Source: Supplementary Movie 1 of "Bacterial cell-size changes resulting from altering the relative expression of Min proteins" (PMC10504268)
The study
The authors change the expression of the division-site regulators MinE and MinD relative to each other in Escherichia coli, and follow single cells to test what this does to cell size and to FtsZ, the protein that forms the division ring.

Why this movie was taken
It is a typical single-cell experiment. Strain KC376 (MG1655 derivative) grows in one growth channel of a mother machine, fed by flowing LB at 32 °C. Green is FtsZ-mVenus, made from the chromosomal ftsZ gene; red is constitutive mCherry, showing the cell boundary. The cells also carry a plasmid with minE–mEos under an arabinose-inducible promoter. In the protocol, cells grow about 5 h without inducer, then arabinose is added to the medium. One frame per minute, 430 frames, single panel. No clock, scale bar or induction mark is visible in the two frames seen; the induction frame and the arabinose dose for this movie are not stated.

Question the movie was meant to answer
Do cell length, division and the FtsZ signal change over time when extra MinE is induced, and if so, how?

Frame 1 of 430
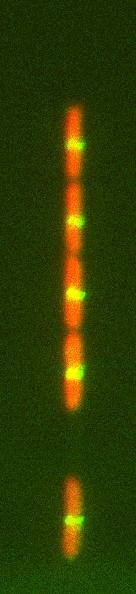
Each rod-shaped *E. coli* cell is preparing to divide at its middle, where FtsZ polymerises under the membrane into a Z ring that recruits the wall-synthesis machinery. From other work, MinD-ATP binds the membrane and carries the FtsZ inhibitor MinC, while MinE stimulates MinD's ATPase and releases it. The resulting pole-to-pole oscillation keeps average inhibition highest at the poles and lowest at midcell; nucleoid occlusion also protects the chromosome. Extra MinE shifts this balance: it could relieve MinCD inhibition and permit polar divisions, or disturb the oscillation and change when rings form or constrict. The movie tests which effects appear in length, division and FtsZ.

The lineage now looks like normally dividing cells, presumably before induction. Five cells of similar length each hold one compact FtsZ-mVenus band close to midcell, with no polar or extra rings, so site selection is working. The mCherry-filled cytoplasm runs through each band without an obvious waist, so these rings have assembled but are not visibly constricting. Dark gaps between the four stacked cells mark probably completed divisions; the fifth cell sits apart. MinE itself cannot be read here, and unconverted mEos might later add to the diffuse mVenus-channel signal.

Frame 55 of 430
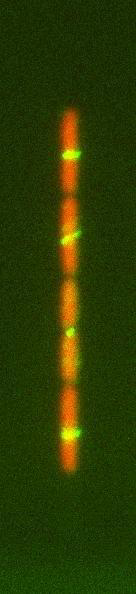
The lineage is cycling through growth, ring closure and division. The cell at the fixed end, probably the closed end of the channel, divides three times, 13 and then 19 frames apart. That is fast for 32 °C at the stated frame rate: in another mother-machine study, *E. coli* in LB at 32 °C averaged 34 min per generation [PMC7932692]. Each time it elongates, splits near midcell and starts again short. Cell number stays low because flow probably carries away progeny pushed out of the open end.

The third cell, now the longest, shows late constriction: its FtsZ-mVenus has shrunk from a cell-wide band to a small spot at a narrowed waist. Its cytoplasm has more diffuse mVenus signal than its neighbours', consistent with subunits leaving the closing ring and becoming available for the next one. Shorter cells already carry cell-wide rings, so FtsZ reassembles early in the cycle. The second cell's ring is tilted, perhaps still condensing into a tight band.

Timing is not uniform. An earlier outermost cell kept elongating around a bright, thick ring to about 1.3 times the length at which its neighbours divided, and left undivided by frame 50. I see no polar rings or minicells, so this delay looks like baseline variability.

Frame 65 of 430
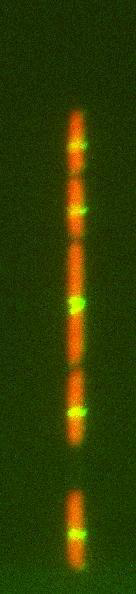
FtsZ is being recycled from one division to the next within minutes. Soon after the third cell's ring closed, both daughters carried midcell FtsZ-mVenus, one as a band and one still patchy. The cell at the fixed end then repeated the sequence: its ring shrank to a spot, it split, and its daughters gathered faint, broad bands that have since sharpened. The third cell's diffuse cytoplasmic signal fell as its daughters' bands formed, supporting reuse of released subunits. In other work, FtsZ filaments treadmill and exchange subunits within seconds, fast enough for this handover.

The former second cell lengthened by roughly half, and its tilted ring condensed into a bright, narrowing cluster, consistent with maturation and early constriction.

Growth pushes cells outward: the former bottom cell has left, and the now isolated cell, already separate from its sister, is drifting out. Rings remain single and near midcell, with no minicells, so I see no sign of excess MinE.

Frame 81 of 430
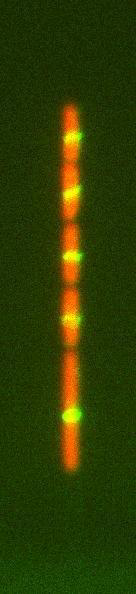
Ring reuse now overlaps with the end of division: the long middle cell built a midcell FtsZ-mVenus band in each future daughter while a remnant still sat at the old septum, then split within about three minutes. Its two upper neighbours followed in turn, and the newest daughters, which held only scattered FtsZ patches after separation, now each carry a band. Subunits released by closing rings probably feed this rapid assembly.

The long cell's division was unusual. Its FtsZ cluster was thick and two-lobed, so my earlier reading of simple narrowing may be incomplete. The outer daughter briefly showed a small mCherry-filled cap beyond an FtsZ spot at its new pole, suggesting a second, slightly offset constriction and perhaps a minicell. That daughter then washed out, leaving this unresolved.

The long cell divided at over one and a half times its neighbours' division length. Its remaining daughter, now the outermost cell, is again long, with a bright, thick ring. One lineage does not establish a MinE effect.

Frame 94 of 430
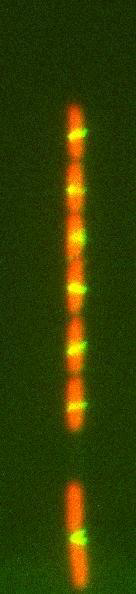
The inner cells complete another nearly synchronous round of division, while the outer cells keep growing without splitting. The third cell constricts first, followed by the second and the cell at the fixed end, and all six daughters now carry FtsZ-mVenus at midcell. The second cell gathered FtsZ in both future daughters around a septal remnant, so overlap between successive rings is not limited to long cells. The fixed-end cell divides at about two-thirds of its division length in the first frames, so division size already drifts in this lineage.

The former outermost cell left undivided. The fourth cell, no longer than its neighbours at first, has outgrown their division length and now drifts outward with a thick, uneven, still cell-wide ring. It elongates almost as fast as they do, so its length reflects delayed constriction. Slow ring maturation or a position effect could explain this; no induction has been marked so far, and minicells and polar rings are absent.

Cells double in length in roughly 16 frames, about half the generation time reported for LB at 32 °C [PMC7932692], so either growth is unusually fast or the true frame interval is longer than one minute.

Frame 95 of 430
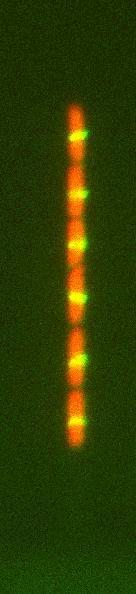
The six newborn cells keep elongating while their division machinery matures; none divides in this interval. The chain lengthens by about 5% in one frame, and each ring shifts further the farther it lies from the fixed end, so growth is shared along the chain. Within the error of a single frame, this matches the roughly 16-frame doubling noted before.

The clearest FtsZ change is in the third cell, whose broad, patchy FtsZ-mVenus has gathered into a compact midcell band. From other work, treadmilling filaments and bundling proteins such as ZapA probably drive this condensation. All six cells now have one cell-wide ring and no clear waist, so rings are again in place early in the cycle, well before constriction.

The long outer cell has left the channel, probably carried off by flow, with its division unseen. Delayed cells lost this way leave their fate unknown, so a MinE effect is better judged in the retained inner cells, which still show normal lengths and single central rings.

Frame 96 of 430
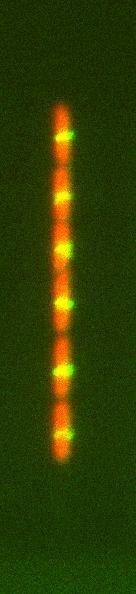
The six cells are still in the growth phase of their cycle: they elongate while each keeps a single Z ring, and none divides or clearly constricts. The chain again lengthens by about 4–5%, with each FtsZ-mVenus ring displaced further the farther it lies from the fixed end. Insertion of new wall along the cell bodies, rather than growth of one cell, probably drives this. The sideways shift of the whole lineage is a stage or registration effect.

FtsZ remains at midcell but changes shape within the rings: the fifth cell's band looks brighter and more even, while the third cell's is rounder and thicker again. The condensation I described in the third cell therefore may not be a settled maturation step; filament rearrangement, ring tilt or focus could produce such fluctuations.

Lengths remain similar, without polar rings or minicells, so there is still no evident effect of extra MinE.

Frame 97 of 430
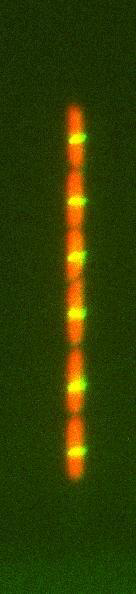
The six cells are still growing between divisions, each holding one midcell Z ring. The chain lengthens by about another 5% and the spacing between neighbouring rings increases all along it, so every cell is probably adding wall and cytoplasm at a similar rate. None divides, and the mCherry outline shows no clear waist at any ring, so constriction has not visibly begun.

FtsZ-mVenus forms thinner, better-defined bands in most cells, including the third, whose ring looked round and thick one frame ago. The boundaries between cells sharpened at the same time, so better focus probably explains much of this. The third cell's apparent loosening in the last note was therefore probably blur, although filament condensation cannot be excluded. Its slightly tilted band still spans the cell, as expected for a ring that is assembled but not closing.

Rings remain single and central, and cell lengths similar, so division-site selection still shows no effect of extra MinE.

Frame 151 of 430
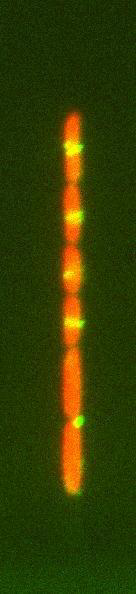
The retained inner lineage keeps dividing at midcell, while the next cell outward keeps growing before it divides. The two innermost lineages pass through about three near-synchronous rounds, with the fixed-end cell dividing about 18 and then 21 frames apart. It does so at only 80–90% of its division length around frame 90, so its size drifted downward while growth continued. Each time, FtsZ-mVenus disperses from the closing septum and re-forms a midcell ring in the daughters. The four inner cells are now two recently separated sister pairs, and only the third still has a weak, incomplete band.

The outer pair comes from one cell dividing now at over one and a half times the inner cells' division length. Its septum still holds an FtsZ spot and its daughters lack midcell bands, so reuse has not visibly begun. Delay again affects an outer cell, making a position effect plausible; no induction has been marked, so ordinary variability remains enough to explain it. The faint mVenus at the outermost pole is no clear polar ring and may reflect channel offset.

Boundaries along the chain move apart with a doubling of about 17 frames.

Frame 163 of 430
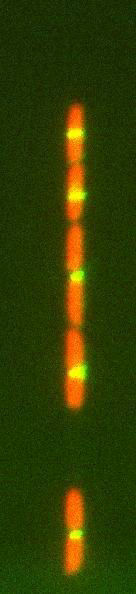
FtsZ again passes from septum to new rings within a few frames, but closely related cells no longer divide together. The cell at the fixed end constricts first: its FtsZ-mVenus shrinks to a septal spot, then disperses into patches in both daughters, which now carry sharp midcell bands. Its probable sister is only now constricting, despite being already longer than that cell was at division. Ordinary variability between sisters is enough to explain one such pair.

The third cell's weak band matured into a full ring. The fourth drifted outward, its ring now compact at a slight waist; both previous outer cells left without a visible division.

Reuse also followed the outer pair's split: the inner daughter had a band within two frames, while its sister's FtsZ stayed patchy. The old septal spot moved alongside that sister, and a similar spot then lingered between cells without clear mCherry. It may be septal material sealed into a tiny minicell, or debris. Retained rings remain single and central.

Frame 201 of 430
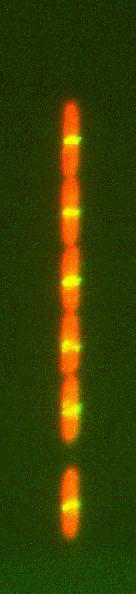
The lineage is still in balanced growth and division: cells double in length about every 17 frames, split near midcell and rebuild one Z ring. The third cell finishes dividing first, then the second, then the cell at the fixed end, whose inner daughter divides again before this frame. The second cell splits before its probable sister at the fixed end, so timing varies even between close relatives.

Newborn cells first hold scattered or faint FtsZ-mVenus, which gathers into a band within about six frames. One dividing cell already has a faint patch in a future daughter while its septal spot persists, again supporting subunit reuse.

The third cell's outer daughter divides before its sister, at a length comparable to inner cells, which weakens my suggestion that outer position delays division. The six present cells have similar lengths and single central rings, without minicells, so no MinE effect is evident.

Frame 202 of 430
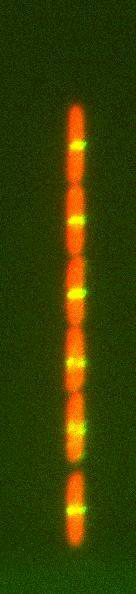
All six cells are in the growth phase between divisions: each elongates around a single midcell Z ring, and none splits or clearly constricts. Ring-to-ring distances along the five touching cells increase by about 5% in total, so wall synthesis is probably spread across the lineage. One frame is too short to revise the roughly 17-frame doubling estimate.

The detached outermost cell also lengthens slightly but hardly moves beyond the shift of the whole lineage, while the growing chain closes more than half the gap to it. This supports outward pushing by growth, with little drag on that cell from flow at this depth.

The fifth cell's FtsZ-mVenus remains broad and uneven, consistent with a ring still condensing, whereas most others are compact bands. Its faint mVenus along one side of the outer pole is not a ring; channel offset or leftover septal FtsZ could explain it. Extra MinE still has no evident effect.

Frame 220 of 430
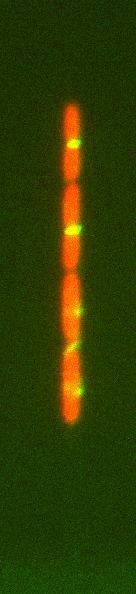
Division timing splits within the lineage: most cells divide at the usual length, but the second cell keeps elongating around a midcell ring that fails to close on time. The cell at the fixed end and the third cell each split at similar lengths, and their daughters assembled midcell FtsZ-mVenus within a few frames. The second cell more than doubled over these 18 frames, so its growth is normal. It reached about 1.6 times its neighbours' division length, so the delay lies after ring assembly.

Its ring thickened, then became tilted and lobed, as in the earlier long cell. An oblique FtsZ remnant now marks the new septum while both daughters already hold midcell patches. Inefficient ring organisation or constriction could cause this; with no induction marked so far, it probably belongs to the lineage's ordinary variability. Because this cell sits deep in the channel, an outer-position effect is less likely.

Its daughters are born about 1.5 times the usual newborn length. The fifth and sixth cells left without a visible division; the fourth was constricting when last seen.

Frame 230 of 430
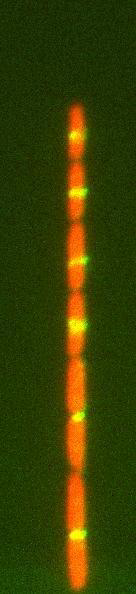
The delayed lineage is correcting its size: the two long daughters are reaching division early in their cycle. Within about two frames of separating, both gathered their patches into sharp midcell FtsZ-mVenus bands. The inner one now constricts, its ring reduced to a spot at a waist while diffuse mVenus rises in its cytoplasm, only about 10 frames after birth. Since birth it has added roughly the length a normal newborn adds over a whole cycle, matching the "adder" size control known from other *E. coli* work. Its sister, equally long, still has a cell-wide ring. The one-cycle delay therefore has not built up into filamentation, which weakens a sustained MinE effect as its cause.

The cell at the fixed end and its neighbour split within about two frames of each other. FtsZ left each septal spot, brightened the daughters diffusely, then condensed into midcell bands over several frames; the fourth cell's is still thick. The retained chain lengthens 1.5-fold, keeping the roughly 17-frame doubling. There are no polar rings or minicells.

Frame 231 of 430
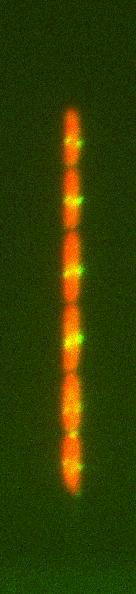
The long inner daughter is finishing its early division, which returns its lineage to normal size within one cycle. Its septum has narrowed to a small FtsZ-mVenus remnant between two nearly separate compartments. Each is about the length of the youngest cells at the fixed end, though its mother was born about 1.5 times too long. This strengthens the adder reading and gives no sign of lasting MinE-induced delay.

Both new compartments already hold faint, uneven midcell FtsZ-mVenus, where one frame ago this cell had only diffuse signal and its septal spot. The released subunits are probably being captured at the new sites before the old ring has fully disassembled.

The equally long sister has left, probably carried off by flow, with its ring still cell-wide when last seen, so it cannot test the size correction. The four inner cells keep their single central rings while their chain lengthens by about 4%. Faint mVenus at the outermost pole is not a clear polar ring.

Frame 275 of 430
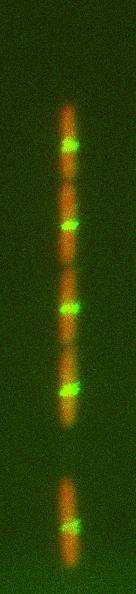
Arabinose induction of extra MinE is marked at frame 232, in one image held for four frames, and growth and midcell division continue after it. Cells lengthen on the same roughly 16–17-frame doubling and rebuild one FtsZ ring each, so added inducer does not slow growth. The fixed-end cell spanning the mark takes about 25 real frames between divisions, its longest cycle so far, yet it divides at a length within the earlier range because it was born small. It then divides again about 14 frames later, and its probable sister follows at about 1.3 times that length after holding a thick, lobed ring. Earlier uninduced cells showed equal or larger delays, so this is not yet a MinE effect. The sister's two daughters already carry full bands, again fitting subunit reuse.

The inner lineage's mCherry begins to fall within about ten frames of the mark, while cells farther out stay bright in the same frames until washout removes them. Lamp or focus drift explains this poorly; inherited variation in reporter expression, diluted by growth, is one possibility, and a link to the medium change is unproven. Lower mCherry makes rings stand out, but mean FtsZ-mVenus signal per cell length shows no step.

Minicells, polar rings and filamentation are absent.

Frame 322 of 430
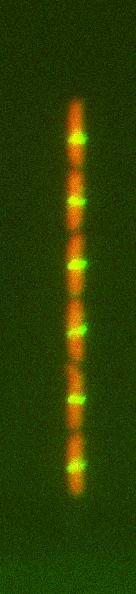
The inner lineage keeps its growth–division balance some 85 frames after induction, with no clear shift in size. The cell at the fixed end divides three times, and the six present cells are three recent sister pairs, each cell with one FtsZ-mVenus band near midcell. The chain still grows with a roughly 16-frame doubling. The fixed-end cell divides at lengths in the middle of its pre-induction range. One inner cell divides about 15% shorter than its neighbours, but such differences occurred before arabinose. Any MinE made so far has therefore not visibly changed division placement or size; it may still be too little, or the Min oscillation may tolerate it.

FtsZ handover is unchanged: newborns hold raised, diffuse mVenus or patches, then full bands within about eight frames. Mean mVenus signal per cell length stays within its earlier range. I see no minicells or lasting polar FtsZ.

mCherry has brightened again along the whole lineage, which weakens my idea of inherited, growth-diluted reporter loss; reversible expression or focus variation fits better.

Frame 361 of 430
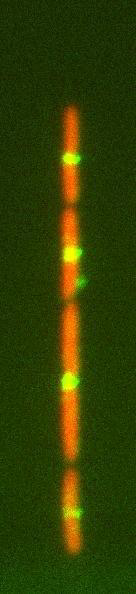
Growth stays steady, with lengths doubling about every 16 frames, but division timing becomes uneven and FtsZ appears briefly at a pole. The second and third cells split first, at the usual length, and their daughters carried midcell FtsZ-mVenus. The cell at the fixed end, of similar length at the start, kept a ring and divided only at about 1.5 times that length. As its ring closed (338–340), FtsZ formed a bright patch in the fixed-end tip, then vanished within about a frame as the daughters' midcell rings filled. A second polar flash came with the next closure, at 351. Earlier closures gave only weaker, diffuse polar signal, so slightly weakened MinCD protection of the pole after induction is plausible, though neither patch constricts.

The inner daughter of the delayed cell divided after about 12 frames, as an adder would predict, and its two progeny hold single rings. The outer daughter, now the third cell, is still undivided and is the longest present, with a bright, thick ring and no deep waist. Because growth and ring placement are normal, ring maturation or constriction is probably limiting.

An FtsZ spot has persisted since the delayed division, first at the septum and now alongside the second cell, outside its mCherry outline; a tiny minicell or septal remnant fits.

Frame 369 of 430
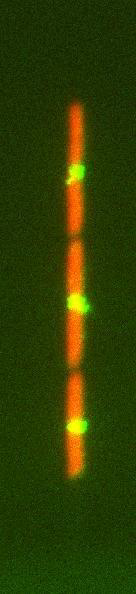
The delayed third cell finally divides, so its block was temporary: the long-lasting ring closes within a few frames and its FtsZ goes to both daughters. Its midcell FtsZ-mVenus shrinks to a spot while midcell signal builds in each future daughter, sharper in the outer one. One frame later the cell has split, leaving a faint septal remnant, and both daughters carry full bands. It divides at nearly twice the usual length. Once closing starts, subunit release and recapture therefore look normal, which again points to constriction onset or ring maturation as the variable step. The outer daughter then leaves, as the former fourth cell did.

Delay is no longer confined to one cell. The two inner cells grow by about a third and are still undivided, both already longer than most inner cells were at division before and soon after induction. The fixed-end cell's band has become tilted and lobed, as in earlier delayed cells. Extra MinE acting slowly could produce this shared lengthening, but uninduced cells occasionally reached such lengths too.

The second cell's ring has been pushed past the outside FtsZ spot, now apparently overlapping it. This independence supports a tiny minicell or septal remnant.

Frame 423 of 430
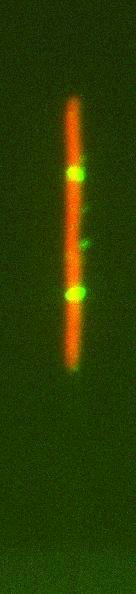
Division now falls behind growth, and the whole lineage lengthens. Length still doubles about every 17 frames, but the fixed-end cell divides only every 22–24, at about 375 and 397. Its division length rises to about 2.3 and then 2.5 times a frame-1 cell, beyond any of its divisions before induction. About 140 frames after the mark, this shared, stepwise lengthening is the first change that clearly favours a slow MinE effect, although there is no uninduced control.

FtsZ also clears less cleanly. A bright septal spot left at 375 stays with that boundary for nearly 40 frames, whereas earlier remnants usually vanished within a few. Other spots sit beside cells, one holding its place as the chain slides past, and some cells show extra bands. In *B. subtilis* lacking MinD, FtsZ persists at old septa and poles and cells are about twice as long [PMC7078482]; weakened MinCD could act similarly here. Trapped tiny minicells could look the same.

At 418–419 the fixed-end body, about three times a frame-1 cell, swaps one midcell band for two near its quarter positions, and the outer cell follows. No gap is resolved between them, so septation may be hidden or unfinished. From about 410 weak FtsZ also flickers beside the fixed-end pole. Loss of outer cells leaves the channel nearly empty.

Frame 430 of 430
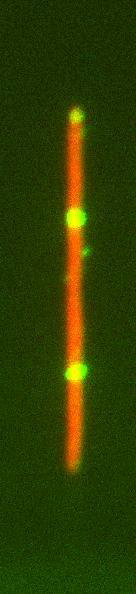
FtsZ has gathered again at the fixed-end pole, more strongly than in its earlier brief flashes. It brightens within about a frame and stays through the last three, coinciding with the mCherry-filled tip. Extra MinE could allow this by relieving MinCD inhibition, and a polar minicell could follow. However, no polar constriction is clear, earlier polar patches vanished within about three frames, and a septal remnant wedged against the tip could look the same.

Growth is unchanged: the mCherry body lengthens about 1.34-fold in seven frames, again a roughly 17-frame doubling. Both inner rings move apart but stay bright, thick and cell-wide, so neither closes. Twelve frames after FtsZ left the middle of this body, only slight narrowing and no gap marks the spot, shallower than at earlier new cell boundaries. Two sisters pressed together, unfinished septation or one filament remain possible; even as two cells, each is about 2.5 times a frame-1 cell and undivided.

The side FtsZ spot keeps its distance from the fixed end while the growing body slides past, so it is probably separate material. The long body extends the lengthening seen since about frame 360, but one lineage without a control cannot prove that MinE causes it.

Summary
*E. coli* divides by assembling FtsZ into a midcell ring that directs septal wall synthesis. From other work, MinCD inhibition, moved pole to pole by MinE, keeps rings off the poles. Before the induction mark at frame 232, cells divided near midcell, and FtsZ-mVenus left closing septa and re-formed in daughters within a few frames. Length doubled about every 16–17 frames throughout, roughly half the 34 min reported for LB at 32 °C [PMC7932692] if frames are one minute apart. The baseline was not uniform: the fixed-end cell divided at about 1.1–1.9 times its frame-1 length, every 16 frames on average, and sporadic cells were delayed (around frames 49, 73, 94, 151 and 220). For about 100 frames after induction little changed. FtsZ then flashed at the fixed-end pole (338–340, 351), and from about frame 360 neighbouring cells lengthened together. FtsZ spots lingered at septa and beside cells. By 430 the remaining body is nearly five times a frame-1 cell, with two thick rings and polar FtsZ.

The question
Yes: length, division and FtsZ pattern change after induction, but late. The fixed-end cell's division length stays at about 1.4–1.6 frame-1 lengths to frame 317, then reaches about 2.0 (340), 1.7 (351), 2.3 (375) and 2.5 (397); at 418, near 3.0, FtsZ moves to two new sites without a resolved split. These last events come 21–24 frames apart while elongation keeps its pace, so cells outgrow their division. Rings still form centrally, but old septa and the fixed-end pole retain or attract FtsZ. Mean mVenus signal per cell length shows no step at induction or clear late fall, so loss of FtsZ is an unlikely cause, though bright rings are partly clipped. Extra MinE weakening MinCD fits. One lineage, an unstated dose and no uninduced control leave cause unproven.

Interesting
1. Lengthening begins more than 100 frames, over six doublings, after the mark. MinE may accumulate slowly, or the oscillation may tolerate a range of MinD/MinE ratios and then fail. Sure of the lag, not its cause; follow tagged MinE and MinD in the same cells at several arabinose doses.

2. A septal FtsZ spot stayed with its boundary from about 375 to 413, whereas earlier remnants usually cleared within a few frames. In *B. subtilis* without MinD, FtsZ stays at old septa and poles and cells are about twice as long, attributed to failed recycling [PMC7078482]. Late lengthening here may share that cause; trapped minicells are an alternative. Moderately sure; add membrane and DNA dyes, and compare remnant lifetime with and without arabinose and in a *minC* deletion.

3. The long cell dividing at 220 left a daughter that divided early, at 230–231, after adding roughly a normal increment, but from 351 lengths rose over successive cycles. Adder-like control may absorb isolated delays, whereas induction may raise the increment itself. Tentative; plot added length against birth length in many lineages before and after induction.

